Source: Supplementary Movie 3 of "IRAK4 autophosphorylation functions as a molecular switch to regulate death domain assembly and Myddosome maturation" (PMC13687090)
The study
The authors use live TIRF microscopy of mouse EL4 cells to follow how MyD88 and the IRAK proteins, which carry a death domain and a kinase domain, come together in Myddosomes at the membrane, and what the kinase domains do in this.

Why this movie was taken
It tests a truncated IRAK4 lacking its kinase domain (IRAK4-Delta KinaseDomain). EL4 cells knocked out for MyD88, IRAK4 and IRAK1 (3xKO) were given back MyD88 (no fluorescent protein tag), truncated IRAK4 tagged with GFP, and full-length IRAK2 (top row) or IRAK3 (bottom row) tagged with mScarlet. Cells sit on a supported lipid bilayer carrying IL-1β. Left to right: label, IRAK4 (inverted grey, signal dark), IRAK2 or IRAK3 (inverted grey), merge (IRAK4 green, IRAK2/3 magenta). One frame every 3 s; clock runs 0 to 600 s. Red scale bar, length not stated for the movie.

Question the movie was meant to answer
When IRAK4 lacks its kinase domain, do IRAK2 and IRAK3 appear at IRAK4 puncta, and if so how often and for how long?

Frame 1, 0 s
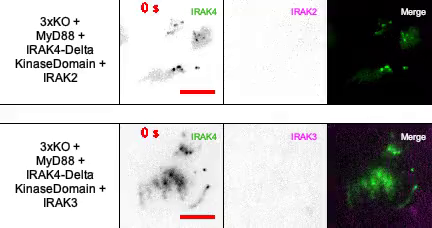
The IL-1 receptor on these EL4 cells meets IL-1β on the supported bilayer, a stand-in for a neighbouring surface. From other work, the engaged receptor recruits MyD88, whose death domains stack into an oligomer; IRAK4 adds its own death domains to that stack, and IRAK1, IRAK2 or IRAK3 can then join, completing a Myddosome. IRAK1 and IRAK2 pass the signal towards NF-κB, whereas IRAK3 is best known for restraining it, although it can also activate NF-κB (PMC10806146). IRAK4's kinase domain could contribute by phosphorylating partners or as a physical part of the assembly. Here it is missing altogether, so the movie asks whether the remaining IRAK4, with its death domain, can still bring in IRAK2 or IRAK3 and hold them.

Truncated IRAK4 is already clustered at the membrane in both lines: compact GFP puncta stand out from a dimmer haze, probably cytosolic protein where the cell lies close to the bilayer. In the IRAK3 line, one punctum sits at the end of a thin, curved cell process. These puncta are probably MyD88-nucleated assemblies, though MyD88 carries no fluorescent tag and cannot be seen. Losing the kinase domain therefore does not prevent IRAK4 from clustering. Neither IRAK2 nor IRAK3 shows a distinct spot at these puncta; one frame cannot tell whether recruitment is absent, late or brief.

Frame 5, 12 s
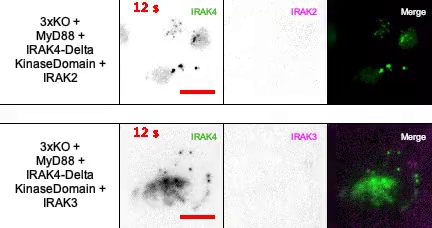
The cells remodel their contact with the bilayer while truncated IRAK4 stays clustered. In the IRAK3 line, an outlying patch loses its haze within about 6 s, yet two discrete puncta remain there at 12 s. That loss is probably membrane lifting or pulling back out of the TIRF field, and the surviving spots suggest that the clusters hold together at sites still touching the bilayer. One separate punctum travels steadily toward the cell body, as if carried by retracting membrane or actin flow, though neither is labelled. On the curved process, the single end punctum gives way to two close spots as the process dims; either one cluster divided or a second came into view.

In the IRAK2 line, the bright puncta persist as the adjacent cell's haze becomes more compact.

Neither IRAK2 nor IRAK3 forms a convincing spot at these puncta. A faint IRAK3 smudge near the process at 12 s is offset from the clusters and close to noise. So these clusters can last at least 12 s without detectable partner, although late recruitment remains possible.

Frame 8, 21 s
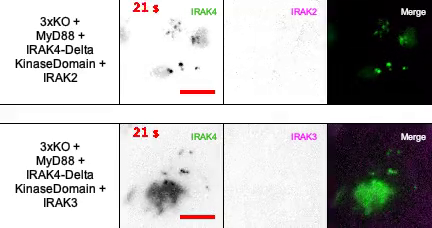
In the IRAK3 line, the cell draws its truncated-IRAK4 clusters together while pulling in its edge. The two puncta on the curved process sweep inward. The leading one closes on the separate punctum, which has paused, by about 18 s, and by 21 s all three probably form a tight row beside the cell body. Meanwhile the process fades almost completely and the main footprint becomes rounder and denser. Movement along with the withdrawing process suggests that membrane retraction or actin flow carries the clusters, rather than free diffusion. The clusters survive this transport as compact assemblies, but whether they fuse or only crowd below the resolution is unclear. The two outlying puncta stay put but dim, perhaps as the membrane there lifts.

IRAK3 makes no spot at the gathered clusters, and the smudge seen at 12 s is gone by 15 s, which supports reading it as noise. Bringing clusters together has not yet produced detectable IRAK3 recruitment.

In the IRAK2 line, the brightest IRAK4 puncta persist with little displacement. A weak IRAK2 speck lies on the punctum beside the lower cell at 15 s and again at 21 s, close to the limit of detection, so a first visit there is possible but not established.

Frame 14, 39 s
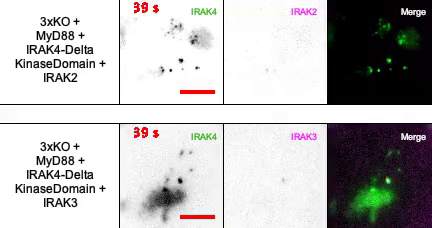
IRAK3 now appears at a truncated-IRAK4 assembly, so losing the kinase domain does not absolutely block its recruitment. In the IRAK3 line, the gathered row tightens to two puncta by 24 s, which stay paired until they become one dense, unresolved spot at 39 s. A weak IRAK3 spot touches the pair at 30 s and again at 36 s, and a distinct one overlaps the joined cluster at 39 s. Probably IRAK3 docks through its death domain. It may have begun before the clusters joined, so coalescence is not clearly the trigger, and one clear frame cannot establish how long IRAK3 stays. The other clusters still lack a clear IRAK3 spot, including one that travels inward from the periphery and halts by about 33 s.

In the IRAK2 line, IRAK2 sits on the IRAK4 punctum beside the lower cell from 21 to 36 s, clearest at 24-27 s. By 39 s two specks lie on neighbouring IRAK4 puncta as that cell's haze recedes. Return to the same punctum for about 15 s makes chance overlap unlikely, so IRAK2 is probably recruited too, though by few molecules; nearly all the other clusters remain without it.

The two outlying clusters persist, so their earlier dimming did not mean the contact was being lost.

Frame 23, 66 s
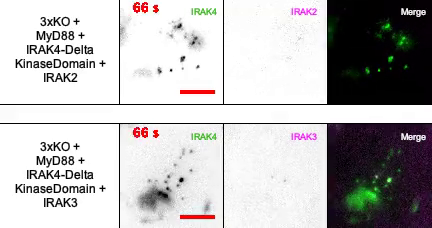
IRAK3 now stays at one truncated-IRAK4 cluster and appears at another. Its spot on the dense, coalesced punctum is clear at 39-42 s, sinks to near noise at 48-51 s, returns by 54 s and is strong again at 66 s. This is either fluctuating occupancy or repeated release and rebinding. A second IRAK3 spot starts at about 48-51 s on a smaller, dimmer IRAK4 punctum and is still there at 66 s. That argues against any need for coalescence into a large cluster; most neighbouring clusters still lack detectable IRAK3.

Meanwhile the IRAK3 cell's footprint narrows, arches and shifts away, and more IRAK4 puncta line up beside it. Some were probably uncovered as haze withdrew, but those appearing in clear areas may be newly assembled or newly in contact.

In the IRAK2 line, the paired specks are lost by about 48 s. From 51 s a clear IRAK2 spot settles on an IRAK4 cluster in the adjacent cell and is still there at 66 s, so IRAK2 can also stay for at least 15 s. Other bright IRAK4 clusters, including those where the lower cell's haze pulls away, remain bare.

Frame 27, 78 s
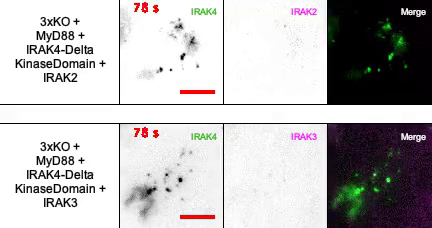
IRAK3 weakens on truncated-IRAK4 clusters without leaving them, while the clusters themselves endure. Both IRAK3 spots are clear at 66-69 s and fall to roughly half by 78 s, yet each still lies on its own cluster and the dense IRAK4 punctum barely changes. The smaller partner-bearing punctum even gains IRAK4 signal from about 72 s, through added IRAK4, merging with a close neighbour or firmer membrane contact. Some IRAK3 therefore probably dissociates without the IRAK4 assembly coming apart, although bleaching of a few mScarlet molecules could look the same.

The IRAK3 cell keeps withdrawing, its footprint opening into lobes. One bright IRAK4 group moves with the retreating edge, while several puncta stay where they were, probably anchored through receptor bound to IL-1β on the bilayer.

In the IRAK2 line, IRAK2 stays on the adjacent cell's cluster to 78 s, dimming at the end, a visit of about 27 s. Another spot shows on an upper cluster at 78 s, and a weak one recurs at the bright cluster between the cells. IRAK2 visits are few, but they can last tens of seconds.

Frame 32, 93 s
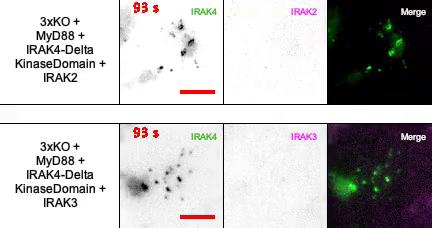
IRAK3 remains at the dense, coalesced truncated-IRAK4 punctum in every frame to 93 s, fluctuating around a low level that fits occupancy by a few molecules. The smaller punctum keeps a weaker IRAK3 spot that is lost into noise around 90-93 s. A third, weak spot shows at the cell-edge cluster at 87-90 s and does not last. IRAK4 clusters nearby that are about as bright stay bare, so the IRAK3 signal is not simply following IRAK4.

The dense IRAK4 punctum looks elongated and almost double by 90 s, so the clusters that came together probably sit side by side rather than having fully fused. Most neighbouring puncta hold position while the cell gathers its lobes into a compact footprint and the IRAK4 group at its edge condenses, consistent with bilayer anchoring.

In the IRAK2 line, a spot on an upper cluster at 78-81 s disappears, a weak one appears at the bright cluster between the cells around 84-90 s, and at 93 s another coincides with the punctum beside the lower cell, where IRAK2 was seen earlier. Repeated binding at the same few clusters is now the likeliest reading.

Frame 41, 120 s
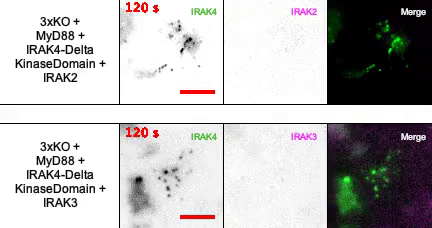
Truncated-IRAK4 clusters persist while the IRAK3 cell reorganises its adhesion around one of them. Its footprint stretches and then shrinks almost to the dense edge cluster by 108-111 s. New contact forms on another side and joins it by 120 s, so the cell probably rolls or swings around that cluster, perhaps using the engaged receptor as an attachment point. Haze also spreads briefly around the central puncta at 102-114 s and recedes, probably a membrane protrusion touching down; one central punctum remains darker afterwards, suggesting added IRAK4 or firmer contact.

The dense, coalesced punctum dims and resolves into two weaker spots by 120 s, supporting side-by-side packing rather than full fusion. IRAK3 there is lost at 102-111 s and comes back from 114 s on what remains, even though its IRAK4 has more than halved, which fits renewed binding. The smaller punctum's IRAK3 shows again at 96-102 s and is gone by about 108 s. The edge cluster, intense in IRAK4, carries almost none.

In the IRAK2 line, the punctum beside the lower cell becomes a short row along a thin process, probably as grouped clusters spread apart. IRAK2 stays on this group from 93 to 117 s, strongest at 105-108 s, its second visit of over 20 s in this line.

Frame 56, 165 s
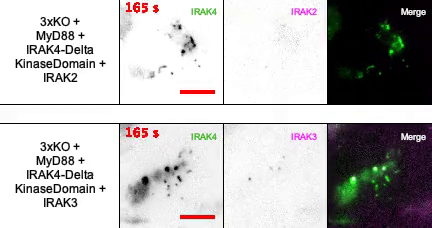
IRAK3 now joins several truncated-IRAK4 clusters at once, its broadest recruitment so far. Among the central puncta, neighbouring IRAK4 spots draw together by 135-144 s into two rounder, denser assemblies. IRAK3 shows at one of them from about 123 s and at both by 135-138 s, and remains on both at 165 s. The remnant of the earlier coalesced punctum also gains IRAK3, strongest at 153 s, then loses it within a single 3 s frame while its IRAK4 stays. Such a sudden drop suggests that one or very few molecules left or bleached. At 153 s IRAK3 also appears abruptly at the cell-edge cluster, which is the strongest site by 165 s. That cluster was already bright in IRAK4 with almost no IRAK3, so GFP bleed-through is unlikely and partner entry can lag well behind clustering. The dimmer puncta remain mostly without IRAK3, so larger assemblies may offer more docking sites, although not all of them fill.

The IRAK3 cell meanwhile swings round and spreads along the cluster row, its haze bridging them by 165 s. The central IRAK3 spots precede that bridge, so closer membrane contact alone does not explain them.

In the IRAK2 line, IRAK2 occupies an upper cell's cluster from 150 s and is still there at 165 s. IRAK4 clusters persist elsewhere without it, and the lower cell's row curves up.

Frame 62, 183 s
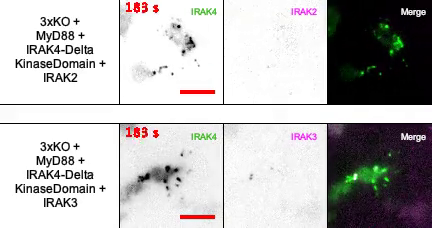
IRAK3 holds on at the cell-edge cluster of truncated IRAK4 even as that cluster breaks up. From about 171 s the single dense IRAK4 assembly shrinks and draws out into a row of smaller puncta, so it was probably several clusters packed together. IRAK3 stays at the inner end of the row, weakening around 174 s, recovering by 180 s and appearing as two close spots at 183 s. With its start at 153 s, this occupancy has lasted 30 s without a gap, so IRAK3 binding can be sustained without IRAK4's kinase domain. It remains selective: the outer puncta of the row lack IRAK3, and of the two central assemblies one keeps a clear spot while the other is faint after 177 s.

The cell shifts its contact from the old footprint onto the central clusters, whose neighbours stay largely in place, again suggesting anchoring.

In the IRAK2 line, IRAK4 clusters persist and IRAK2 remains sparse. Its spot on the upper cluster lasts to 171 s and shows again at 180-183 s, and one returns on the lower cell's row by 183 s. These coincide with IRAK4 puncta far more often than scattered specks would, so occasional binding is likely.

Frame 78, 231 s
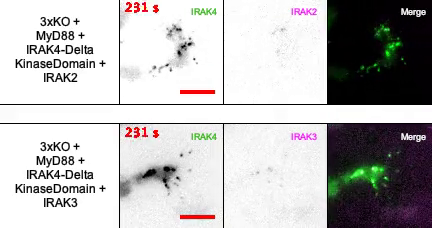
IRAK3 shifts from strong occupancy of one truncated-IRAK4 assembly to weaker occupancy of many. The edge cluster keeps a strong IRAK3 spot to about 201 s, which then fades stepwise and is almost gone at 219 s, a stay of about 65 s. IRAK3 is back there from 222 s. Meanwhile the IRAK4 row packs into a dense wedge as the cell's trailing contact withdraws. IRAK3 falling as IRAK4 becomes denser weakens the idea that assembly size alone sets recruitment; bleaching could contribute to the loss but not to the return. The main central assembly is strongest in IRAK3 at 192-198 s and fluctuates afterwards. From about 204 s two small IRAK4 puncta outside the main haze also carry weak IRAK3 for around 25 s, so neither a large cluster nor a dense footprint is needed. The trailing contact then spreads again while the central IRAK4 puncta barely move.

In the IRAK2 line, the lower cell's haze retreats, leaving its IRAK4 row in place, and IRAK2 becomes more frequent. Two neighbouring spots occupy the upper cell's clusters, from 210 s and 213 s, both still present at 231 s, and one holds the cluster between the cells at 213-219 s. Most IRAK4 puncta remain bare.

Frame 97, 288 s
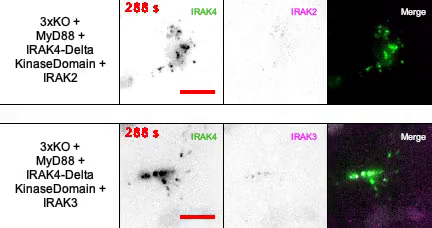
IRAK3 sits at several truncated-IRAK4 clusters throughout this interval, and the clusters are separating enough to show it. In the IRAK3 line, the cell withdraws its trailing contact by about 258 s, leaving a few small IRAK4 puncta behind. The dense wedge at its edge then loosens, and by 279-288 s its parts and the central assemblies form a row of discrete puncta. This again fits clusters packed side by side rather than fused. IRAK3 is present in the inner part of the wedge and the central assembly in nearly every frame, brightening to about 246-276 s, and holds the outer tip of the wedge from about 237 s. By 288 s these spots form a row that matches individual IRAK4 puncta. Recovery above the level at 219-231 s means that new IRAK3 arrives. A small punctum outside the main footprint also carries IRAK3 around 246-270 s, while the outermost ones stay mostly bare.

In the IRAK2 line, IRAK2 is at its clearest so far. A spot holds one upper cluster from 231 s to about 282 s, peaking at 234-249 s. A second occupies the adjacent cell's clusters at 243-267 s, and a third stays on the lower row from 261 s to 288 s. Several neighbouring IRAK4 puncta still lack it. Haze meanwhile spreads from the adjacent cell's contact towards the lower row.

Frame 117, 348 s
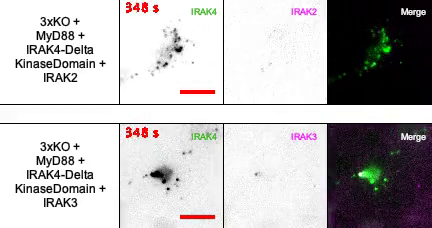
The IRAK3 cell gathers its truncated-IRAK4 clusters again, and IRAK3 stays with the packed group. Its footprint shortens and rounds up as the row of puncta closes, reaching three tight assemblies by 309 s and a dense wedge at the cell edge by 348 s. The row of IRAK3 spots shrinks with it, to two or three by 309-339 s and one clear spot with a faint neighbour at 348 s. IRAK3 has now been detectable at this edge group almost continuously for over three minutes, although crowding hides whether the same molecules stay or exchange. The trailing part loses its IRAK3. Weak IRAK3 also visits isolated puncta that barely move: one of the outlying pair around 294-303 s, and one beside the cell at 294-297 s and 324-339 s.

In the IRAK2 line, the upper clusters, the neighbouring contact and the lower row join into one crescent of IRAK4 puncta by about 312-330 s. A neighbouring cell's hazy contact withdraws while a discrete IRAK4 punctum appears at its edge by about 309 s, probably new assembly, or a cluster uncovered as the haze cleared. IRAK2 occupies several puncta along the crescent at once: two at its upper end from about 303 s for 40 s or so, one on the lower row, and a changing few between. By 348 s fewer are clear, mainly on the lower puncta. A minority of IRAK4 puncta thus carry IRAK2 at any moment, some for tens of seconds.

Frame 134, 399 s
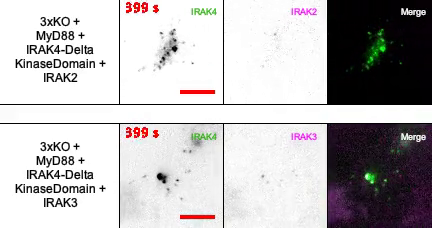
IRAK3 now strongly joins an isolated truncated-IRAK4 cluster as well as the packed group. A discrete punctum beside the IRAK3 cell, near noise at 348 s, carries a clear IRAK3 spot at 351 s. The spot is bright until 363 s apart from a dip at 360 s, then falls to a weak but steady level that lasts to 399 s. The nearly all-at-once arrival and uneven steps suggest a few molecules binding and leaving. A smaller punctum farther out also shows IRAK3 at 351 s and around 369-372 s. Neither a large assembly nor overlying haze is therefore necessary.

The cell meanwhile withdraws its broad contact, leaving a compact knot of IRAK4 clusters. IRAK3 stays clear on the knot in every frame to 399 s, with a weaker spot on the neighbouring smaller punctum at 363-387 s.

In the IRAK2 line, the cell's peripheral IRAK4 puncta draw inward into one elongated group. IRAK2 spots follow the IRAK4 row, several at a time by 393 s, and move in with it; the one at the row's lower end persists through most of 351-399 s. Sparse but repeated IRAK2 recruitment is now well supported, though most puncta have no partner and single spots come and go.

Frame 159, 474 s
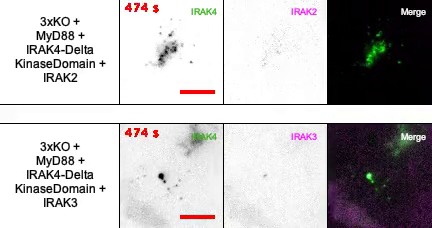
IRAK3 stays on the dense truncated-IRAK4 cluster as the cell around it gives up most of its contact. In the IRAK3 line, the haze around the knot clears by about 411-423 s, leaving one compact IRAK4 punctum with a short tail of smaller ones. They barely move afterwards, which supports anchoring to the bilayer. IRAK3 is present at the dense punctum in every frame to 474 s, fairly steady apart from a dip at 465 s, so occupancy is lasting here even if single molecules exchange. The first tail punctum shows IRAK3 to about 411 s. The isolated punctum loses its IRAK3 at about 417 s, before it dims and resolves into two weaker IRAK4 spots by about 438-450 s. A neighbouring cell meanwhile spreads its contact toward the outlying pair of puncta without clear IRAK3 recruitment.

In the IRAK2 line, the brightest IRAK4 punctum weakens while the row persists. IRAK2 holds two or three neighbouring IRAK4 puncta at the upper part of the group from about 405 s to 447-465 s, brightest at 426-435 s, and another farther down the row for about a minute. By 474 s only weaker specks remain. Bright IRAK2 particles also pass outside the cell at 426-450 s; these jump or drift between frames, unlike the spots held on IRAK4 puncta.

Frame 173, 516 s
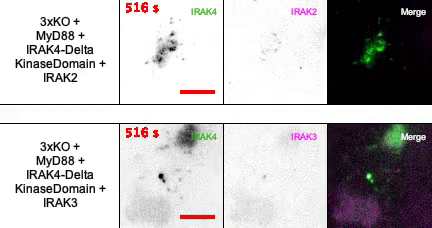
IRAK3 keeps its hold on the one dense truncated-IRAK4 cluster, even with almost no cell haze around it. The cluster and its short tail stay in place, and an IRAK3 spot lies over the dense punctum in every frame to 516 s, somewhat stronger at 504-516 s than earlier in the interval. Small outlying IRAK4 puncta fade, so anchoring there may be weaker. Two neighbouring cells widen or round up their contacts. One brings mostly IRAK4 haze; the other, with relatively more IRAK3 signal, shows only diffuse haze and no lasting puncta. Thus IRAK3 near the membrane does not form spots by itself, which fits recruitment to IRAK4 assemblies, although that cell may simply be in looser contact.

In the IRAK2 line, three IRAK2 spots settle on the IRAK4 group from about 471-477 s and remain recognisable to about 516 s. Two of them are among the clearest of the movie at 480-504 s, and the brightest weakens towards 510-516 s. By 516 s the IRAK4 puncta crowd into curved groups with three or four weaker IRAK2 spots over them. A clear IRAK2 speck lies away from any IRAK4 punctum at 516 s but was not there at 513 s, unlike the spots that stay on the clusters.

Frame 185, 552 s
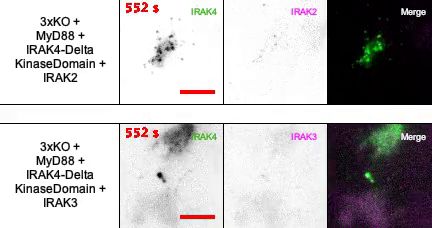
The truncated-IRAK4 clusters in the IRAK2 line loosen from crowded curved groups into discrete puncta, and IRAK2 follows their arrangement. Four or five IRAK2 spots lie along the IRAK4 group at 528-546 s, most of them recurring at the same puncta from frame to frame, and a weaker diagonal row is still there at 552 s. The clear off-cluster speck seen at 516 s was gone by the next frame. Lasting position on IRAK4 makes binding far more likely than chance overlap, although about two thirds of the IRAK4 puncta have no detectable partner.

In the IRAK3 line, the dense IRAK4 cluster and its tail stay fixed, while IRAK3 there wanes to about half: the spot is steady to around 540 s and weaker, though still detectable, at 552 s. A few molecules have probably gone through dissociation or bleaching. From about 534 s the IRAK4-rich neighbour spreads its contact toward the cluster, yet its IRAK4 remains diffuse, so contact close enough for TIRF does not immediately yield clusters. The IRAK3-rich neighbour's footprint turns patchy, probably as its membrane partly lifts.

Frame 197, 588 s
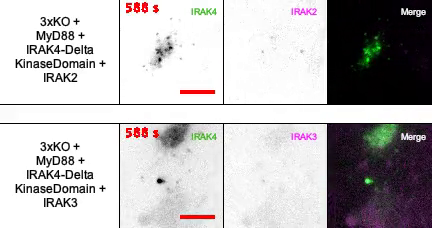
The dense truncated-IRAK4 cluster in the IRAK3 line gives up its fixed position and closes on its own tail. From about 570 s it shifts steadily by roughly its own length, while the tail's outer end stays nearly in place, so the tail shortens and swings to the side. Membrane retraction or actin flow probably pulls the dense part past a better-anchored end. A weak IRAK3 spot stays over the cluster in every frame and moves with it, so a few molecules probably travel with it; the cell-edge cluster carried far less IRAK3 signal at 105-147 s despite intense IRAK4, so GFP bleed-through alone is an unlikely explanation.

The IRAK4-rich neighbour draws its contact into a more compact footprint without visible puncta, and the IRAK3-rich neighbour shifts its thinning contact across, nearer to the cluster. Faint IRAK4 puncta lie around the dense cluster, some already in a loose row at 561-570 s, probably small new or newly touching assemblies, without clear IRAK3.

In the IRAK2 line, haze thins but IRAK4 puncta persist. Three IRAK2 spots stay on the same parts of the IRAK4 group through most of this interval, two of them clear at 588 s. A bright speck off the group from about 582 s changes place in every frame, so it is probably a mobile particle rather than evidence for chance overlap.

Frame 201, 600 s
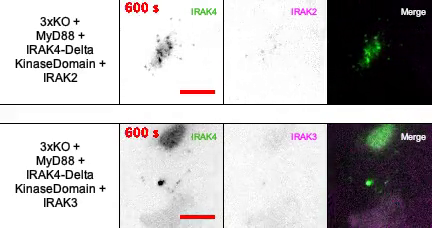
The dense truncated-IRAK4 cluster in the IRAK3 line finishes drawing in its tail: the remaining stub shortens until the assembly is nearly round by 600 s, either merged or packed below the resolution. A weak IRAK3 spot stays over it throughout, so a few molecules probably remain bound. Beside it, small IRAK4 puncta sharpen from about 594 s into a loose diagonal row without clear IRAK3. They may be newly nucleated assemblies, or existing ones brought into the TIRF field as the IRAK3-rich neighbour's edge comes nearer.

In the IRAK2 line, the mobile off-group speck is gone by 597 s, and by 600 s several IRAK2 spots lie mostly over the IRAK4 group, two of them where IRAK2 has been seen for the past minute, though at least one lies outside it.

Over ten minutes, IRAK4 without its kinase domain clusters persistently. IRAK3 joins a minority of clusters, many only for seconds, but one edge group almost without a break from 153 s. IRAK2 also joins a minority, more often as time goes on, in visits from a single frame to about a minute, and repeatedly at the same sites. Recruitment is therefore sparse and weak but not abolished. Without full-length IRAK4 here, this movie cannot show how much either is reduced.

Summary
IL-1β on the bilayer engages the IL-1 receptor. From other work, the receptor recruits MyD88, whose death-domain oligomer takes up IRAK4 and then IRAK1, IRAK2 or IRAK3. Here IRAK4 lacks its kinase domain, yet it is already clustered at 0 s in both lines, and clusters persist to 600 s while cells move, retract and reshape their contact. MyD88 is unlabelled, so its presence in the clusters is inferred.

IRAK3 is first clear at a coalesced IRAK4 cluster at 39 s and fluctuates there to 153 s, with gaps. A second cluster carries it from about 50 s to 105 s. It joins two central assemblies from 123-138 s and the cell-edge cluster at 153 s, where it stays in nearly every frame as that cluster breaks up, repacks and ends as the last dense cluster at 600 s. Small isolated puncta carry it from 204 s, most clearly at 351-414 s. IRAK2 starts with single visits (21-36, 51-78, 93-117 s) and becomes more frequent from 210 s, with several spots at a time on the IRAK4 group to the end.

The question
Yes, both partners appear at IRAK4 puncta lacking the kinase domain, but on a minority of them. At any moment about 3-7% of IRAK4 puncta carry IRAK3 in the first two minutes, about a quarter at 240-300 s and about a tenth at the end. For IRAK2 the share rises from about 5% to 31%. About half to three quarters of IRAK2 spots, and most IRAK3 spots, lie on an IRAK4 punctum, against under 12% for shifted positions. Many visits last only one or two frames; some last tens of seconds to about a minute, and the IRAK3 edge group is occupied for over seven minutes, where exchange is hidden. In the study's companion movie, IRAK1 is almost absent from puncta of the same truncated IRAK4, which argues against a general bleed-through. Few cells, unknown expression levels, bleaching and the lack of full-length IRAK4 with full-length IRAK2 or IRAK3 prevent any measure of how much recruitment is reduced.

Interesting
First, one cell-edge IRAK4 cluster was bright long before IRAK3 arrived within one frame at 153 s, and another lost IRAK3 within one frame at 156 s while its IRAK4 stayed. Partner entry may be a separate, reversible step. In cells with intact IRAK4, photobleached MyD88, IRAK4 and IRAK1 in Myddosomes hardly recover within 60 s (PMC8105725), so reversible binding here could reflect the missing kinase domain. I am moderately confident; single-molecule tracking with bleaching controls, or FRAP of IRAK3, would test it.

Second, clusters gather and separate again (row to dense spot by 39 s, two spots by 120 s; wedge to row by 288 s), suggesting packing without fusion, though MyD88 puncta are reported to undergo both fusion and fission (PMC8105725). I am fairly confident for these cases, though the last cluster's tail at 588-600 s could have merged. Super-resolution imaging or two-colour IRAK4 would tell.

Third, clusters stay put while the cell retracts, yet some are carried inward (12-21 s, 570-600 s), suggesting bilayer anchoring opposed by actin. The movement is clear, the cause a guess; actin labelling, latrunculin, and mobile versus immobile IL-1β would test it. Detached membrane remnants could also explain the stationary puncta, which a membrane dye would show.

